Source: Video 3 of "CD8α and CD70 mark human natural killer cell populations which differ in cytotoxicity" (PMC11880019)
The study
The authors culture human blood NK cells in IL-2, sort them into four subsets by CD8α and CD70, and compare how they behave towards cancer target cells.

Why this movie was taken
It is one of four time-lapse movies of NK cells mixed with 721.221 cells (a transformed human B cell line) in Geltrex-coated wells with 2% Geltrex. It probably shows one sorted subset; no caption says which (CD8α-negative CD70-positive if the files follow the legend order, unsure). Targets carry calcein green, NK cells calcein red-orange; TO-PRO-3 in the medium fluoresces on binding the DNA of dead cells. Display colours are not stated: green should be targets; blue is probably the NK label and red TO-PRO-3. Single panel, widefield, 10x objective, over a grey background that looks like transmitted light. Images were taken every 3 min for 5 h; the printed clock here runs 0 to 95 min. Scale bar probably 50 µm, as in the matching figure.

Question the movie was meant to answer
Does an NK cell contact target cells, for how long, and do any targets die, how many and when?

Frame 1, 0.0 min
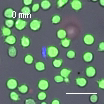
The system is a cytotoxic lymphocyte hunting in a crowd of tumour cells. One NK cell, identified by its probable calcein red-orange label, lies among dozens of 721.221 B cells, so any kills can be followed one at a time. These targets are known to lack classical HLA class I (HLA-A, -B and -C), which removes much of the inhibitory signal that restrains NK cells. Typically, an NK cell crawls, adheres to a target, and, if activating signals win, polarizes its lytic granules and releases perforin and granzymes; death-receptor ligands can kill more slowly. Calcein stays in cells with intact membranes, so its loss and TO-PRO-3 entry would report target lysis.

At the start, nearly all targets retain bright calcein and look intact; several extend small pointed protrusions, as live B cells often do. A few are dimmer, perhaps from uneven loading or early leakage, but without clear TO-PRO-3 staining. The NK cell is elongated, about 20 by 7 µm, and lies alongside a large round target. This shape could mean migration or spreading against the target; one frame cannot show whether a synapse has formed. The diffuse TO-PRO-3 haze away from the NK cell is probably an out-of-focus cell already dead, so it should not be counted as a kill.

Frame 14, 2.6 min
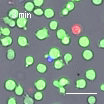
The NK cell has moved along the large target and is now pressed against it. In a single 3 min step it went from elongated to compact and shifted about 15 µm, roughly 5 µm/min if the path was direct, a plausible crawling speed for a lymphocyte. Its label overlaps the target's lower edge, so it probably lies partly over or under that cell. Rounding up on contact fits a migration stop, in which integrins such as LFA-1 would hold the pair while activating receptors are engaged, but a passing touch is still possible.

The target keeps its calcein and excludes TO-PRO-3, so no lytic hit is visible. The small calcein-filled knob beside the NK cell need not be damage, since targets far from it carry similar knobs as they change shape.

The TO-PRO-3 haze has sharpened into a dead cell, supporting the earlier reading: it has probably settled into focus, about 60 µm from this NK cell.

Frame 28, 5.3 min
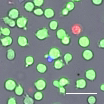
The system did not visibly change. The NK cell still presses against the large target, and every cell keeps the same outline and staining, down to the finest protrusions. Living B cells and a crawling lymphocyte would hardly hold so still, so this is almost certainly the same 3 min exposure held on screen, not a new time point.

The hold therefore can't be counted as contact time or as evidence of a stable synapse. A passing touch and a committed, integrin-anchored stop both remain possible, and only the next acquired image, near 6 min, can start to separate them. The touched target's retained calcein and lack of TO-PRO-3 likewise add nothing to the earlier reading: as of 3 min, no lytic hit had become visible.

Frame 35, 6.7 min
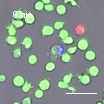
The NK cell has probably made its first kill: the membrane of the large target it was touching has failed between the 3 and 6 min images. The target has lost most of its calcein, leaving a faint residue, and has swollen into a pale, balloon-like bleb, while untouched neighbours stay bright. Perforin pores would explain this, letting calcein escape while ions and water rush in and the membrane balloons. Such rapid lysis favours granule release over slower death-receptor killing, though delivery itself isn't visible and coincidental death can't be excluded.

The target's nucleus shows no clear TO-PRO-3 yet, perhaps because the dye needs time to enter and bind DNA. The small knob on the target has also lost its calcein, so it was probably continuous with this cell and may have been an early bleb after all.

The NK cell has moved around to the victim's opposite flank, where it also touches a neighbouring target, still calcein-bright. One image can't show whether it is detaching or starting a second engagement.

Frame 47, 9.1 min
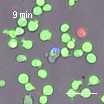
The NK cell has not left its victim: over this 3 min step it spread back across the dying target, flattening into a cap over one side of it, while a thin process reaches the neighbouring live B cell. Lytic conjugates often outlast the hit, because integrin adhesion must be dismantled before the NK cell can detach. The process could be a probe, an early second contact, or a tether still holding a neighbour it had touched. That neighbour, probably the one touched at 6 min, keeps its calcein, so there is no sign of a second hit.

The first target keeps only patches of calcein, and its balloon now looks smaller and better defined, suggesting that swelling has stopped. The patches may be dye trapped in organelles or intact compartments. Its nucleus still shows no clear TO-PRO-3 about 3 min after calcein loss became visible, so uptake or binding may be slow or still too dim to see. The shared drift of the surrounding cells is not migration.

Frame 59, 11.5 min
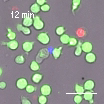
The NK cell is shifting its engagement from its first victim to the neighbour. It has withdrawn most of its body from the dying cell and is now compact between the two, probably still touching the victim's edge while overlapping the live target's near side. Such serial engagement lets one NK cell, which carries many lytic granules, attack several targets.

The second target has separated from its cluster and become angular, with pointed protrusions. The NK cell may be pulling it through adhesions, but these B cells also change shape and move unaided. Its bright calcein shows an intact membrane, so this is contact without a visible lytic hit.

The first victim is now a pale ghost with central calcein remnants. With the NK cell off it, its body looks broader, which weakens my earlier suggestion that swelling had stopped. About 6 min after calcein loss appeared, clear TO-PRO-3 staining is still absent, so here calcein loss reports membrane failure earlier than nuclear dye does.

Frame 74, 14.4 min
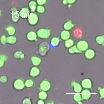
The NK cell has brought more of its surface onto the second target: by 15 min it stays compact, about 12 by 13 µm, but overlaps more of that cell's near edge. A broader overlap fits an early synapse, with adhesion and actin spreading, although granules and actin are not labelled and overlap in depth could look the same. With contact in two successive acquired images, a brief touch is less likely, but the target's calcein is still bright and TO-PRO-3 is excluded, so no lytic hit is visible.

The second target has pulled in most of its pointed protrusions and rounded up. This could be a response to engagement, but untouched B cells change shape just as fast. The pair's displacement need not mean pulling, because an untouched neighbour moved similarly.

A narrow gap now separates most of the NK cell from its first victim, so it has probably detached. The ghost's balloon has shortened, suggesting partial collapse, and small calcein remnants persist. About 9 min after calcein loss appeared, its nucleus still lacks clear TO-PRO-3.

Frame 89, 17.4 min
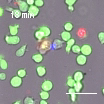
The NK cell has very probably made its second kill: the target it was pressed against has lost most of its calcein between 15 and 18 min. Firm overlap was first seen at 12 min, so membrane failure followed within about 3 to 6 min, though a touch may date back to 6 or 9 min. Two contacted targets failing in sequence while untouched neighbours stay bright makes coincidental death less likely, and the speed again fits perforin and granzyme delivery. This victim looks angular and pale rather than ballooned, and its nucleus still lacks clear TO-PRO-3.

TO-PRO-3 signal now overlaps the first victim, but it cannot be assigned to that cell's nucleus. The haze is blurred over about 20 µm, wider than the roughly 14 µm of a dead cell in focus, and it spills past the victim's sharp outline. It more probably comes from a loose dead cell lying out of focus over or under the ghost, although late dye entry is not excluded by one image.

The NK cell is compact again and appears to touch both victims, so my suggestion that it had detached from the first was premature, or it has re-touched it.

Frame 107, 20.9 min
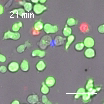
The NK cell is still lodged between its two victims and has not engaged a third target. It stays compact and appears to touch both, so detachment is slow even though both membranes have already failed. Residual integrin adhesion could hold it there, or it may be pausing before it migrates; adhesion molecules are not labelled.

The first victim is a pale ghost without TO-PRO-3, while a sharper stained body lies about 25 µm away beside a live target. DNA-bound dye would hardly leave a nucleus in 3 min, so the haze seen over that victim at 18 min came from this loose dead cell or fragment, which has since drifted and come into focus. It should not be counted as a third kill.

The second victim is now rounder, with only faint calcein, supporting lysis. Both ghosts still lack nuclear TO-PRO-3, the first about 15 min after calcein loss appeared, so scoring death by that dye alone would miss both kills so far.

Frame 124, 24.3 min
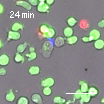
The NK cell is reaching a third target while still attached to its first victim. By 24 min it has stretched from a compact body into a wedge about 13 µm long, with one end spread along the ghost's flank and the other against the underside of a live B cell. That B cell has also shortened and come toward it, so the contact may owe as much to the target's movement as to NK crawling. Its calcein is bright, so this is possible serial engagement without a visible hit. The TO-PRO-3-positive body beside this target's bright neighbour was there before the NK cell arrived and is not its kill.

The first ghost has turned and shifted about 10 µm. A lysed cell can't crawl, so the attached NK cell or passive flow probably moved it. The second victim is rounder and now separated from the NK cell by a narrow gap, suggesting release. Both ghosts still lack clear nuclear TO-PRO-3, about 18 and 6 min after calcein loss appeared.

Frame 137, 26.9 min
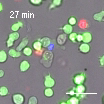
The NK cell has probably hit its third target: the B cell it was reaching at 24 min has lost about half of its calcein by 27 min. That cell is now round and pale but brighter than the two ghosts, so either leakage was caught partway or the damage was limited. Contact was first seen at 24 min and absent at 21 min, so the membrane began to leak within about 6 min, again fitting granule release. Some other targets are naturally dim, but the dim B cell nearest this cluster can still be seen separately and the other neighbours are accounted for, so the identification is fairly firm. The next image should show whether calcein keeps falling.

The NK cell has drawn back from a wedge to a compact shape, still against this target and at or near the first ghost. The second ghost now lies well clear, confirming release. The bright neighbour keeps its calcein; the TO-PRO-3-positive body has travelled with it, so the two probably adhere.

Neither ghost shows clear nuclear TO-PRO-3, even about 21 min after the first lost calcein, and the third target excludes the dye.

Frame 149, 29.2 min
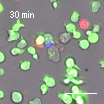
The NK cell has tightened its hold on the third target, which is damaged but not lysed. By 30 min the NK cell has flattened into a band about 17 by 9 µm along its lower flank, which fits synapse spreading.

The target has not faded further: it still holds about half of the calcein it had at 24 min, clearly more than either ghost. Unchecked leakage should have continued to drain the dye, so the hit at 27 min was probably limited, and the membrane may have resealed. Other work shows that perforin pores can be sublethal and that the calcium entering through them triggers rapid membrane repair (PMC8410835), but neither pores nor calcium are reported here.

The first ghost still lies against or very near the NK cell, so its release is unconfirmed. Both ghosts lack clear nuclear TO-PRO-3, about 24 and 12 min after their calcein loss. The bright neighbour overlaps the dead body's TO-PRO-3 signal but keeps its calcein, so it is not a new kill.

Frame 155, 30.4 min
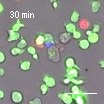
The system did not visibly change: the clock still reads 30 min and every cell keeps the same outline and staining, so this is the same exposure held on screen rather than new biological time. The NK cell's flattened contact with the third target can't be counted as lasting any longer.

The target's remaining calcein likewise says nothing new about its membrane. Because this cell was as bright as its neighbours at 24 min and lost about half its dye by 27 min, two possibilities stay open: a brief leak that resealed, or a slow leak too small to see over one 3 min step. The image due at 33 min should help. A collapse to ghost-like paleness would point to final lysis soon after the NK cell spread, while steady calcein would favour a resealed cell. For now the count stands at two probable kills, both with calcein loss but no clear nuclear TO-PRO-3.

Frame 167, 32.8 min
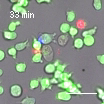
The NK cell is still engaging the third target, but it has crawled around to the opposite side, and that target is still alive. It moved about 11 µm relative to the shared drift, from the target's lower flank to the gap between it and the bright neighbour, touching both. This suggests scanning across the target, or a shift toward a fourth one, rather than a fixed synapse.

The third target has kept the roughly half-level calcein it had at 27 min and stretched out, with small protrusions on the side away from the NK cell. Remodelling of this kind needs working actin and ATP, so the earlier partial dye loss was survivable. Calcein steady for about 6 min favours a leak that resealed over one that continued, although a very slow leak can't be excluded.

A narrow gap now separates the NK cell from the first ghost, so it has probably let go. Both ghosts still lack clear nuclear TO-PRO-3. The stained body is now wedged between the bright neighbour and another live B cell; both keep their calcein, so the count stays at two probable kills.

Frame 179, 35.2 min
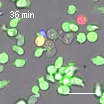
The NK cell has very probably made its third kill: the target it was touching at 33 min has now lost nearly all its remaining calcein and become a round, pale ghost. Contact was first seen at 24 min, so complete failure took about 9 to 12 min, longer than for the second target. It came in two steps, a loss of about half the dye by 27 min, then a plateau while the cell still remodelled, then this collapse. The late drop, soon after the NK cell moved around it, fits a fresh or cumulative lytic hit after limited damage, though granules are not labelled.

Its thin processes persist, pale, toward the second ghost, probably remnants of its live shape. The NK cell is compact, at the ghost's edge and against the bright neighbour, a possible fourth target. That neighbour keeps strong calcein; the TO-PRO-3 overlapping it is probably the adherent dead body.

None of the three ghosts shows clear nuclear TO-PRO-3, the first about 30 min after calcein loss appeared.

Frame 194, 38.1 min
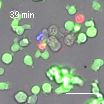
The NK cell has probably made its fourth kill: between 36 and 39 min the bright neighbour it was pressed against lost nearly all its calcein. Where that round cell lay, a pale, irregular body with a rounded bleb and faint calcein remnants now lies against the NK cell. The TO-PRO-3-positive dead body remains beside it, no longer overlaid by strong calcein. That dye signal predates contact, so it isn't evidence of this kill. Contact was first seen at 33 min, so failure became visible within about 6 min, again fitting granule release.

The identification needs confirming, because the crowded cells have rearranged and a live target just beyond the dead body now has two lobes; if one lobe is the displaced neighbour, no kill occurred.

The NK cell has shifted about 8 µm and stretched along the pale body's outer flank, so it has not visibly detached. The three earlier ghosts still lack clear nuclear TO-PRO-3, the first about 33 min after its calcein loss.

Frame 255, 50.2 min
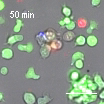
The NK cell has probably killed a fifth target. By 41 min it had crawled off the presumed fourth victim and reached a live B cell on the outer side of the ghost cluster. At 44 min it was wedged against this target, which kept its calcein and had a pointed process. By 47 min a pale, crumpled body lay there instead, so failure became visible about 3 to 6 min after contact was first seen. Crowding leaves some doubt about identity, but the timing again fits granule release, with no obvious slowing across serial kills.

The NK cell still caps this remnant at 50 min. The two-lobed target had become a single live cell by 41 min, which modestly supports the fourth kill.

TO-PRO-3 now overlaps a pale, rounded ghost. This could be late dye entry, but the stained dead body has travelled with the cluster, so overlap is likelier. Another pale cell beside it retains faint calcein; it may be a rotated earlier victim, so I don't count a sixth kill.

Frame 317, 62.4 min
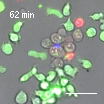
The NK cell has paused in its serial killing. By 53 min it left the rim of its fifth victim and crawled into the middle of the ghost cluster, where it stayed through 62 min, compact and overlapping or wedged between dead targets. No live target clearly touched it there, although B cells from a loosening clump moved close to the outer ghosts. Residual adhesion to corpses could hold it, or the corpses may simply block its way. Partial granule depletion is possible too, but not tested here.

The pale cell with faint calcein at 50 min faded almost completely by 53 min and, by 59 min, had a rounded bleb. I now favour counting it as a sixth victim, probably hit by about 50 min; six pale bodies can be separated at 62 min, though crowding leaves doubt. Several carry smooth, balloon-like blebs, consistent with osmotic swelling after membrane failure.

By 53 min the strong TO-PRO-3 signal had separated from the ghost it overlapped, supporting a travelling dead body. The second victim, which lies clear of that body, has meanwhile gained a weak TO-PRO-3 tint that about doubled between 39 and 62 min but is still far fainter than a fully stained dead cell. Dye entry is therefore slow rather than absent.

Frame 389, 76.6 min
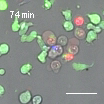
The NK cell remains in its pause: it probed outward from the ghost cluster but made no visible seventh kill. It stayed compact through 65 min, stretched along the ghosts' outer edge to about 20 µm by 71 to 74 min, then rounded up again over a central ghost in the latest image (the clock still reads 74 min, but the cells have moved). This suggests that it can still crawl but is held by adhesion or boxed in by corpses.

Live B cells pushed up against the ghosts from 65 min, and one now has a thin end beside the NK cell, perhaps touching it. All these neighbours keep their calcein, so proximity alone isn't triggering lysis; whether a synapse formed or granules are depleted can't be seen.

Between 65 and 68 min, three ghosts apparently rotated around the NK cell, probably pulled by it or pushed by the B cells. Six pale bodies remain, supporting the earlier count. TO-PRO-3 entry is now uneven among them: a ghost with a larger balloon stains most clearly, over its nuclear region, the second victim keeps slowly gaining tint, and another ghost beside the NK cell stays almost free of dye.

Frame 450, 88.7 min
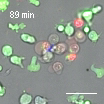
The NK cell has probably ended its pause with a seventh kill, without leaving the ghost cluster. A live B cell's thin end lay beside it at 77 min; by 80 min a crumpled body with reduced calcein adjoined the NK cell, and by 83 min it was almost drained. Seven pale bodies can now be separated, the newest with a rounded bleb and faint calcein remnants. Failure within about 3 min of apparent contact again fits granule release, so the NK cell was not exhausted; here the target's own movement probably brought it within reach.

The NK cell remains between corpses, stretched while touching the new victim, then small and angular. In the ghost with the large balloon, the nuclear region stains still more strongly with TO-PRO-3, supporting late dye entry.

Far from this NK cell, a B cell broke into a cluster of blebs by 80 min yet keeps its calcein. Its membrane is therefore intact, and the blebbing could be early apoptosis or the reversible blebbing of a living cell; no contact with the NK cell was visible, so I don't count it.

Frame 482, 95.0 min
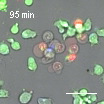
The NK cell stays lodged among its victims and makes no visible eighth kill by the end of the movie. It was compact at 92 min, then stretched to about 14 µm across two adjoining ghosts by 95 min, so it can still remodel its shape. It keeps its label, suggesting that its own membrane survived repeated killing; other work shows that cytotoxic lymphocytes resist their own perforin, partly through tightly ordered membrane lipids (PMC6881447, in killer T cells). The live B cells around the cluster keep changing shape and retain calcein, none clearly touching it, so lack of access could explain this lull as well as depleted granules.

Seven pale bodies remain separable, supporting about seven probable kills in 95 min, although crowding leaves that number uncertain. The large-ballooned ghost has the strongest nuclear TO-PRO-3, the second victim's tint has kept rising for more than an hour after its calcein loss, and one ghost still shows almost none, so dye entry is slow and uneven. The B cell far from the NK cell that was in blebs from 80 min was compact and smooth again by 92 to 95 min with bright calcein, so it was probably not dying.

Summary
One NK cell acted as a serial killer, crawling between 721.221 targets, pressing against them, and leaving most of those it engaged as calcein-depleted ghosts. Fast lysis fits perforin and granzyme release, though granules were not labelled. Its first target lost calcein between 3 and 6 min, its second between 15 and 18 min. The third, first touched at 24 min, lost about half its calcein by 27 min, held the rest while remodelling its shape, then failed between 33 and 36 min. A fourth probably failed by 39 min, a fifth by 47 min and a sixth, less certainly, by about 50 min. The NK cell then stayed among its victims until about 80 min, when a live B cell that had moved beside it probably became the seventh. It kept its label and could still change shape at 95 min. Ghosts ballooned, consistent with osmotic swelling, while TO-PRO-3 entered slowly and unevenly. Most uncontacted B cells stayed calcein-bright throughout and kept reshaping.

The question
The movie answers partly: contact and killing are clear, but the exact count and durations are not. The NK cell touched several targets and probably killed about seven in 95 min. The first two deaths are the best supported (6.7, 11.5 and 17.4 min notes), followed by the third (26.9 and 35.2 min). The fourth to seventh (38.1, 50.2, 62.4 and 88.7 min) rest on tracking through crowded ghosts. Calcein loss usually followed first visible contact within about 6 min or less, but its completion took 9 to 12 min for the third target. Example serial killers in a similar assay with antibody-coated 721.221 cells needed tens of minutes for some targets (PMC8008054). Contact often outlasted lysis. The 3 min interval, overlap and travelling dead bodies limit precision, and one cell cannot characterise its subset.

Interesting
1. Victims lost calcein long before clear TO-PRO-3 staining; the first still lacked it about 33 min later. The second, lying apart, gained tint steadily for over an hour, while another ghost stayed almost unstained. Pores may be small or partly resealed, or DNA may be poorly accessible. The slow, uneven entry is well supported, its cause is not. Test with raw intensities, a second DNA dye, and calcium chelation shortly after the first calcein loss.

2. The third target lost half its calcein, stopped leaking and stayed active, then failed after the NK cell moved around it. This might reflect repaired damage followed by a second hit. Killer T cells are reported to hit B-lymphoma cells in an all-or-none way but solid-tumour cells additively (PMC8410835), so sublethal damage to a B cell would be notable. The two-step loss is fairly well supported, the mechanism is a guess. Test with target calcium imaging and a membrane-repair reporter at intervals of seconds.

3. The NK cell stayed among corpses for about 30 min, then probably killed a target that came to it. Residual adhesion or physical trapping may limit killing more than exhaustion does. The pause is fairly certain, the explanation is a guess. Test by labelling granules, partly blocking LFA-1 after lysis, and presenting fresh targets during the pause.

